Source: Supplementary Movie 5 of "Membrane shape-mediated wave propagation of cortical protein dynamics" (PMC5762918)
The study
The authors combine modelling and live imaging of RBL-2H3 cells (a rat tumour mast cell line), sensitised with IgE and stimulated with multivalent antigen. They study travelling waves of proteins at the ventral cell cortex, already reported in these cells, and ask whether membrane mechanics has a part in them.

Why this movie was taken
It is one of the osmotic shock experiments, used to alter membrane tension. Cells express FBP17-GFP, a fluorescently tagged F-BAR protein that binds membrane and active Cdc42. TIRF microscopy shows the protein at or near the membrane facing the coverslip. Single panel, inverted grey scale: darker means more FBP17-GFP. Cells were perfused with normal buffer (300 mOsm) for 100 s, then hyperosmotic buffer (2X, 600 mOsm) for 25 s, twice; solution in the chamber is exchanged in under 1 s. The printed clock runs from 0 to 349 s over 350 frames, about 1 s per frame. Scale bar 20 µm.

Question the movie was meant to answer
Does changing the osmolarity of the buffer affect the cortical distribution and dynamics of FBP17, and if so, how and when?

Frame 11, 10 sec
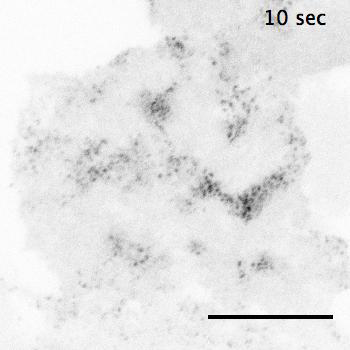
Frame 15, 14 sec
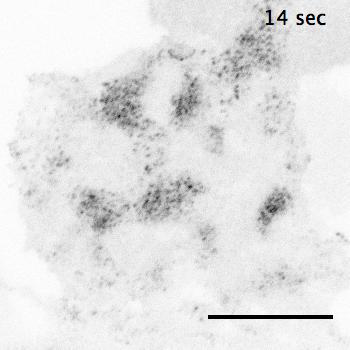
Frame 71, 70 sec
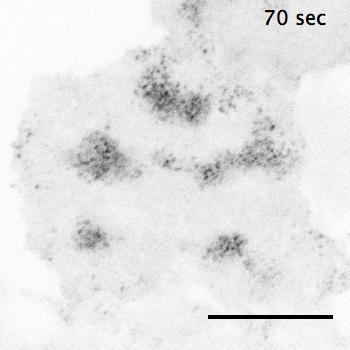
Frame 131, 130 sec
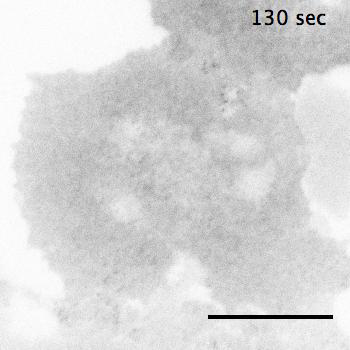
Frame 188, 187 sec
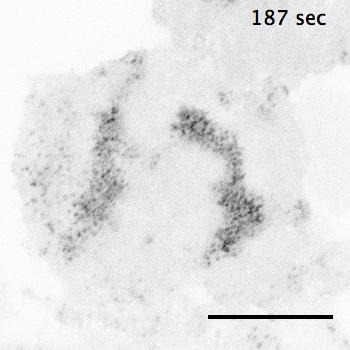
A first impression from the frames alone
Hyperosmotic buffer reversibly switches FBP17 from clustered waves to uniform haze, twice in the same cell. Seen: cycling continues a few seconds after each 2X label, then clusters disappear, haze rises and no recruitment zone crosses for longer than one wave period; waves return after each washout. Known: water loss lowers volume and usually tension, but also raises crowding and ionic strength. Inference: a slack membrane alone does not favour F-BAR waves. FBP17 is still available near the glass, so the lost step is probably organisation into clusters, through curvature, Cdc42 activity or actin, and not supply of protein.

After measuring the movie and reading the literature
Salty shock stops waves; haze is concentrated cytoplasm
In one mast cell, doubling the buffer's saltiness stopped the travelling protein waves and spread a haze over the cell in both of two shocks, as the authors report, and their own controls attribute the haze mainly to the shrunken cell's more concentrated contents.

What cannot be decided comes first: the movies contain no tension reading, membrane marker, Cdc42 sensor or constant-osmolarity control, so why waves stop is untested here.

What is seen is clear. In one large mast cell, in two of two hyperosmotic shocks, travelling FBP17 activity falls about eightfold and recovers. The local rhythm is 14 s before, between and after, while the pause is 37 s, so more than one cycle is lost. Both sampled neighbours also gain haze and bare glass hardly changes, but arrest there is not shown: one loses activity without losing puncta contrast, and the other has no clear waves.

Two details of the first reading need correction. Cycling after each label is matched by an equal delay at washout, most simply a timing offset. And the haze is not uniform. Pale patches open within it; eight of nine in the first shock overlap patches in the second, and they close within a second or two of washout. Published work on water trapped beneath cells offers a good explanation, unproved here. In the hypo-osmotic movie, similar patches appear on return to normal buffer, also a shrinking step.

The meaning of the haze is largely settled by the source paper. Soluble mCherry rises about 1.7 fold in 2X buffer and FBP17 about 1.4, in 24 cells, and volume falls by about half. The haze is therefore chiefly concentrated cytoplasm, and FBP17's smaller rise fits release from the membrane. A caution: the wave-free floor here rises 2.4-2.6 fold, more than halved volume predicts, so display offset, a deeper evanescent field or some diffuse binding may add to it. The reader's idea that assembly rather than supply fails remains plausible, but the haze is not evidence of membrane-bound protein.

The authors favour altered tension; deoxycholate, which they use to lower tension at constant volume, also stops FBP17, actin and height waves. But 2X solute also changes crowding and salt, and my comparison of wave strength with haze could not separate them.

The main finding is the stated message of this movie and Fig. 4b. Not found described: the two restarts begin about 1 µm apart and unfold alike, beyond all 10,272 unshocked pairings. The similarity weakens once haze clears, when three pairings match it, and the site was already busy. One pair in one cell is only a lead.

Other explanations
1. Crowding, concentration or ionic strength stops the Cdc42/actin cycle. For: 2X solute; puncta strength follows the haze of a wave-poor neighbour on nearly one curve in and out. Against as sole cause: deoxycholate, used as a constant-volume treatment, also stops waves. 0.35 as dominant cause.
2. Focus or display change. Against: visible edges, sharp pale patches within haze, glass nearly unchanged, reversed sign in Movie 4, soluble-marker control. The edge-width test was weak. 0.03 as sole cause.
3. Deeper evanescent field from a higher refractive index. For: floor rise above twofold. Likely adds to haze; does not explain lost clusters. 0.1 as main source of haze.
4. Perfusion artefact. Against: opposite signal changes in hypo and hyper shocks. A constant-osmolarity switch was not found. 0.05.
5. Membrane lift hides waves. Could apply in the pale patches, not the larger area where haze remains but waves stop. 0.05 for the whole effect.

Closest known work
Nearest: PMC5762918 (opened; source). Same movie, same observation, with a soluble-marker control. Nothing of the main claim is left as new; only the recurrent pale patches and similar restart were not found described.
PMC4490354 (opened, passages): increased osmolarity produces vacuole-like dilations, tied to water confined between cell and substrate. Same kind of feature as the pale patches; no FBP17 waves in the passages read.
PMC6925243 (opened, passages): hypo-osmotic swelling disassembles caveolar rosettes, which return on release, with FBP17 involved; fibroblasts, opposite shock, no waves in passages read.
PMC7649350, PMC11378572, PMC6413885 (opened, passages): FBP17 curvature sensing, mast-cell waves, cortical waves; no osmotic-shock result found with the words searched.
PMC11006906 (opened): searched for vacuole-like dilations and hypertonic, no match.
PMC10579240 (abstract only): traction increases as cells shrink.

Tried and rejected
Spliced frames: none. Arrest in 'all visible cells': withdrawn; the top neighbour is equivocal and the right one uninformative. Hysteresis between wave strength and haze: nearly one curve both ways, no separation of volume from tension. Continued cycling during true exposure: same lag at washout, read as label offset. Exact fold change as concentration: rejected because display black level is unknown, and floor and mean disagree (2.4-2.6 against 1.4-1.5). Agreement of my 1.4-1.5 with the paper's 1.4 is thus not independent proof. Edge width: too noisy to be a strong focus test. Raw restart correlation of 0.9: dominated by shared haze. Literature searches for osmotic wave arrest found only the source paper.

